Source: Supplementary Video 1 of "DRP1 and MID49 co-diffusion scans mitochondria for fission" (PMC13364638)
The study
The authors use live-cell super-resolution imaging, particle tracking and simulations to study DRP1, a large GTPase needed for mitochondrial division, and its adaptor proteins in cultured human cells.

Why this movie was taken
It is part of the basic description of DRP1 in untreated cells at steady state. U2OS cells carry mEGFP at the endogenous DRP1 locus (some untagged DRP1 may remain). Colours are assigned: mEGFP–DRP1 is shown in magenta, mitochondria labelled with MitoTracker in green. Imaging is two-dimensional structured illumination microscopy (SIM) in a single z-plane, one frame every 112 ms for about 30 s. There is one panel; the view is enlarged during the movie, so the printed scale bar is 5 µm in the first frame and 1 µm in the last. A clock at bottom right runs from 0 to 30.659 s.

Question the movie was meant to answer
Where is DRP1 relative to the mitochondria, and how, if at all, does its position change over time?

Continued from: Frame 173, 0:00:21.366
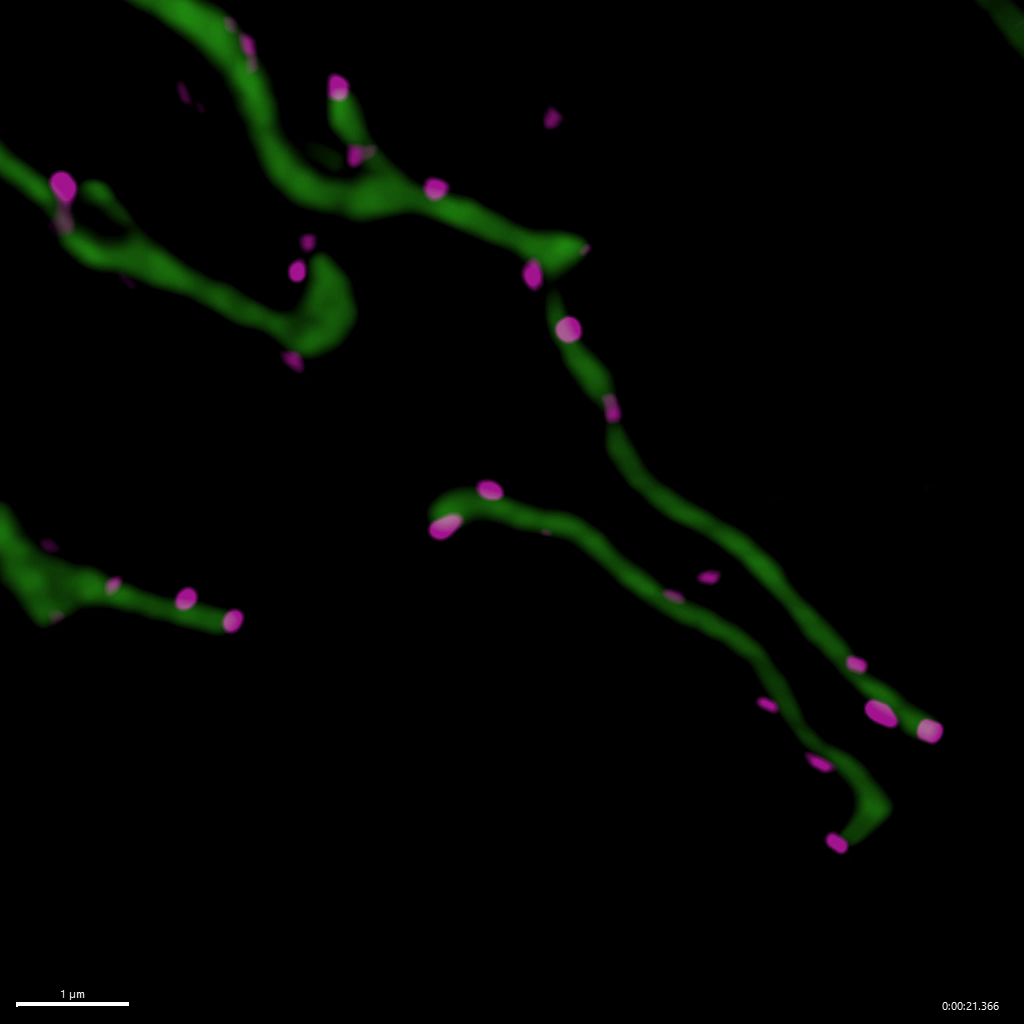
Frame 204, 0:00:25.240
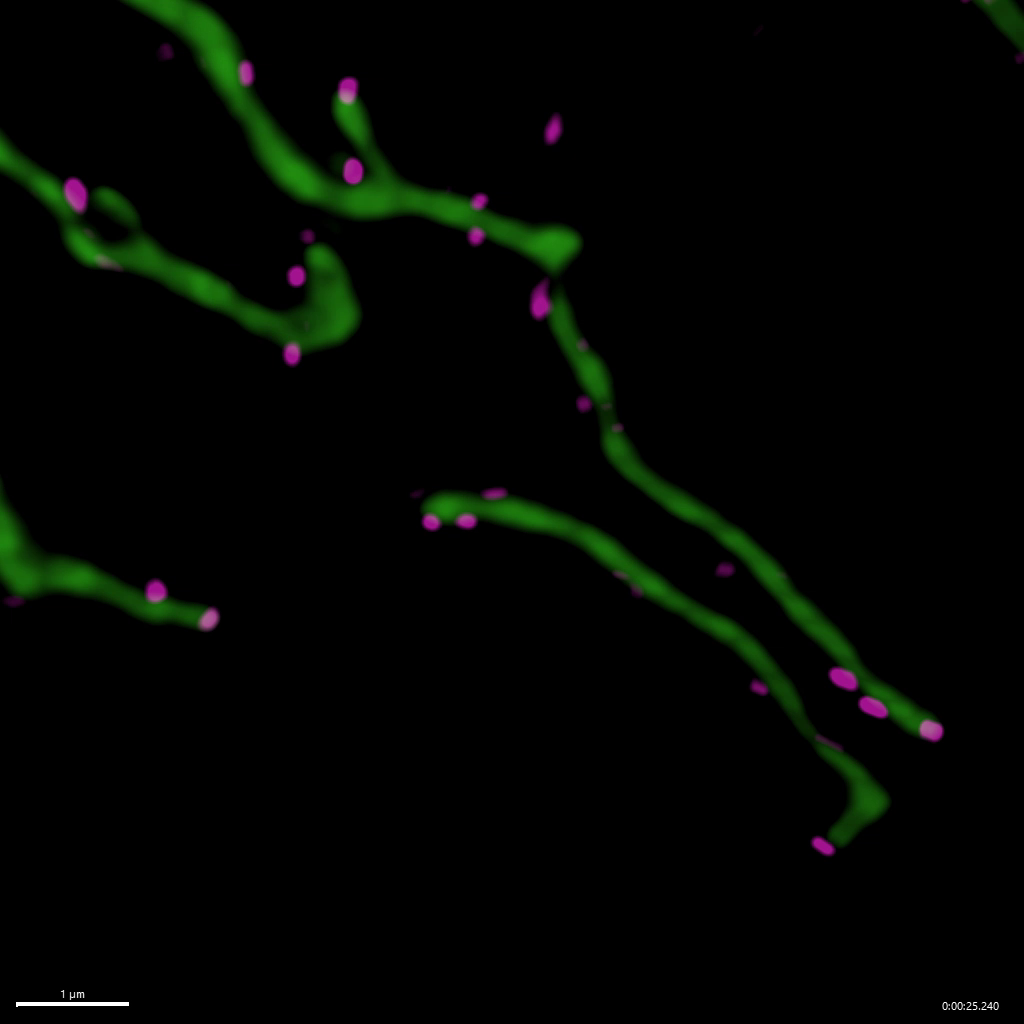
DRP1 is leaving narrow sites as readily as it arrives, and neither candidate division on the long tubule is completed. At the pointed corner, the mitochondrial signal is fully interrupted for about 0.4 s, from 21.6 to 21.9 s, over a gap of little more than 0.1 µm. By the next frame, at 22.0 s, a faint thread spans it again. The ends never retract, so a thread slipping in and out of focus or a very brief separation and refusion both fit better than a lasting division. The upper DRP1 assembly meanwhile breaks into weaker spots that appear to move back along the mitochondrion's underside. On the lower tubule, a small spot on the flank grows as the large assembly shrinks, leaving one body there by about 24 s, as if protein were transferred. The neck is again pinched almost to nothing at the end.

At the neck below, DRP1 shrinks and separates into weak spots while the tubule stays continuous, so capture there was temporary.

Around the inner tip of the other long mitochondrion, an elongated assembly shortens as a spot strengthens beyond the tip, becomes an arc around it, then settles on its underside. Between the long tubule's side arm and its pointed corner, two spots now face each other about 0.3 µm apart across the tubule, possibly a partial ring in section or independent assemblies.

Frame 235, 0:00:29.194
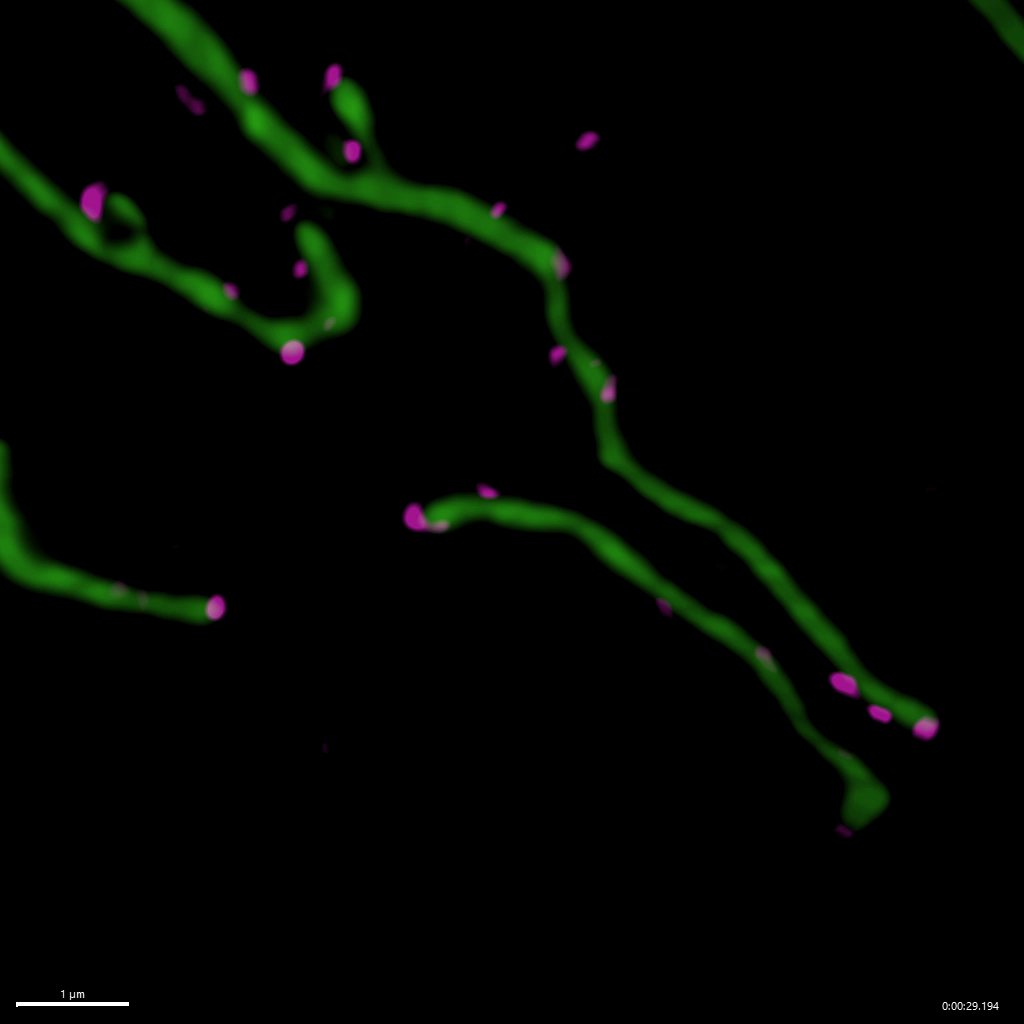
The long tubule has not divided at the candidate site. A thin mitochondrial connection below the pointed corner is back by about 25.5 s and thickens roughly threefold between 27 and 29 s as the corner smooths. The earlier break was therefore brief, whether it was a thread leaving focus or a separation followed by rapid refusion.

DRP1 redistributes meanwhile. The flank assembly weakens and ends about 0.5 µm farther down, a new spot forms at the corner over the last half second, and DRP1 at the lower neck strengthens, stretches along the tubule and then compacts, again without cutting. The two facing spots become unequal and end as one, so they were not a stable ring.

At the inner tip of the other long mitochondrion, the end spot enlarges while its neighbour nears and joins it as a tail, consistent with sliding or subunit transfer. Its opposite end pulls back and loses most of its DRP1.

An off-mitochondrial punctum beyond the long tubule's side arm nearly vanishes, and one reappears about 0.3 µm away, probably the same complex carried through focus on an unlabelled structure.

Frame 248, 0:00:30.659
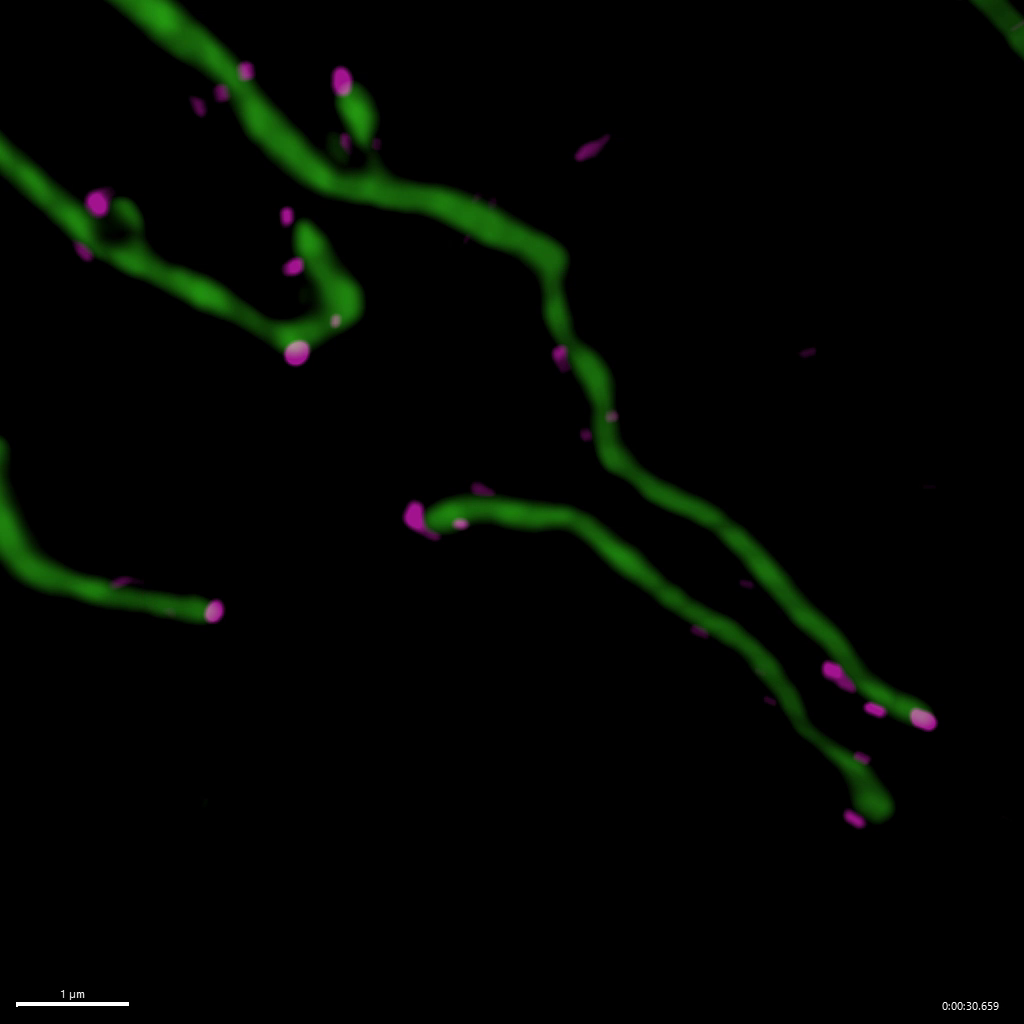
DRP1 remains mobile and exchangeable to the end, and one new neck now looks like the best remaining candidate for division. On the side arm with the swollen free end, the bright punctum beside the stalk weakens after about 29.9 s. By the last frame two faint spots flank the stalk, and the mitochondrial signal between swelling and stalk has dimmed by nearly half but can still be followed. An oligomer may be disassembling as the neck narrows, but the ends have not separated and focus could explain the dimming.

Elsewhere, DRP1 leaves the long tubule's corner and shrinks at the neck below without cutting. At the other long mitochondrion's inner tip, a spot separates from the tail I described, so that joining was partly reversible. Its distal end regains DRP1, at the tip and higher on its flank.

Large tip and bend assemblies persist. Over the movie, DRP1 mostly stays mitochondria-associated while relocating, merging and splitting, with no division established; I infer sliding plus subunit exchange.

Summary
DRP1 in this untreated U2OS cell sits mainly as small assemblies on or against mitochondria, probably held there by adaptors (not labelled here). At 0 s, puncta mark tubule sides, tips and branch points, mostly where there is no narrowing. Through about 6 s, large assemblies mostly stay put while weak spots appear, strengthen, dim or vanish within tenths of a second. From about 6 to 7 s, DRP1 bridges a slender side arm and then gathers into the punctum at its fork, which grows by about what the arm loses. Over longer times assemblies travel, join and separate: streaks become spots (10–14 s), and DRP1 switches tubule sides (by 17.5 s). Around 21 s DRP1 gathers at one neck; at another site the mitochondrial signal breaks for about 0.4 s (21.6–21.9 s), then is bridged again, and by 29 s that connection is thick and DRP1 has moved on. The tip assembly of the long distal tubule persists throughout. At 30.7 s a side-arm neck is dimming, but no division is established. In a division in another movie of this study, one large assembly spanned the neck and split into two caps as the ends moved apart; nothing here does that. Sliding plus subunit exchange is my inference. From other work in U2OS cells, only about 2.5% of DRP1 puncta take part in an observed division over 10 min (PMC4755738).

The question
Most visible DRP1 lies on or beside mitochondria: at 0 s about 87% of puncta are within 0.2 µm of a labelled one, and about 10% lie more than 0.3 µm away. Its position is dynamic: some assemblies stay at tips or bends, while others shift along or around tubules, merge, split, appear or fade. Comparing 6.185, 17.507 and 30.659 s shows rearranged assemblies on the same mitochondria, beside a lasting tip assembly. The movie answers clearly that DRP1 is mostly mitochondria-associated and that its arrangement changes. It answers only partly how: one focal plane cannot always separate sliding from exchange, focus change or mitochondrial motion. It does not show dispersed cytosolic DRP1, or the role of adaptors.

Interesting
First, DRP1 persists at some mitochondrial tips, notably the long distal tubule's (0–30.659 s). Tips may retain DRP1 through curvature, adaptors or an earlier division. Persistence is clear, its cause unknown. Image adaptors with DRP1, photobleach tip assemblies, and follow tips from their formation.

Second, some off-mitochondrial puncta hold position or drift slowly, one by about 0.4 µm in under 4 s. They could ride on peroxisomes, ER or unlabelled mitochondrial membrane. I am fairly confident they do not diffuse freely, but unsure of the carrier. Add peroxisome, ER and outer-membrane markers, with volumetric imaging.

Third, narrowing and DRP1 can be uncoupled: one neck lacked clear DRP1 at 10–14 s, gained it by about 21 s and lost much of it by 25 s without division. Narrowing may come first, through ER or actin, with DRP1 sampling the site. Confidence is moderate, as faint oligomers could be missed. Image ER and actin in three dimensions, and acutely inhibit actin or DRP1's GTPase.

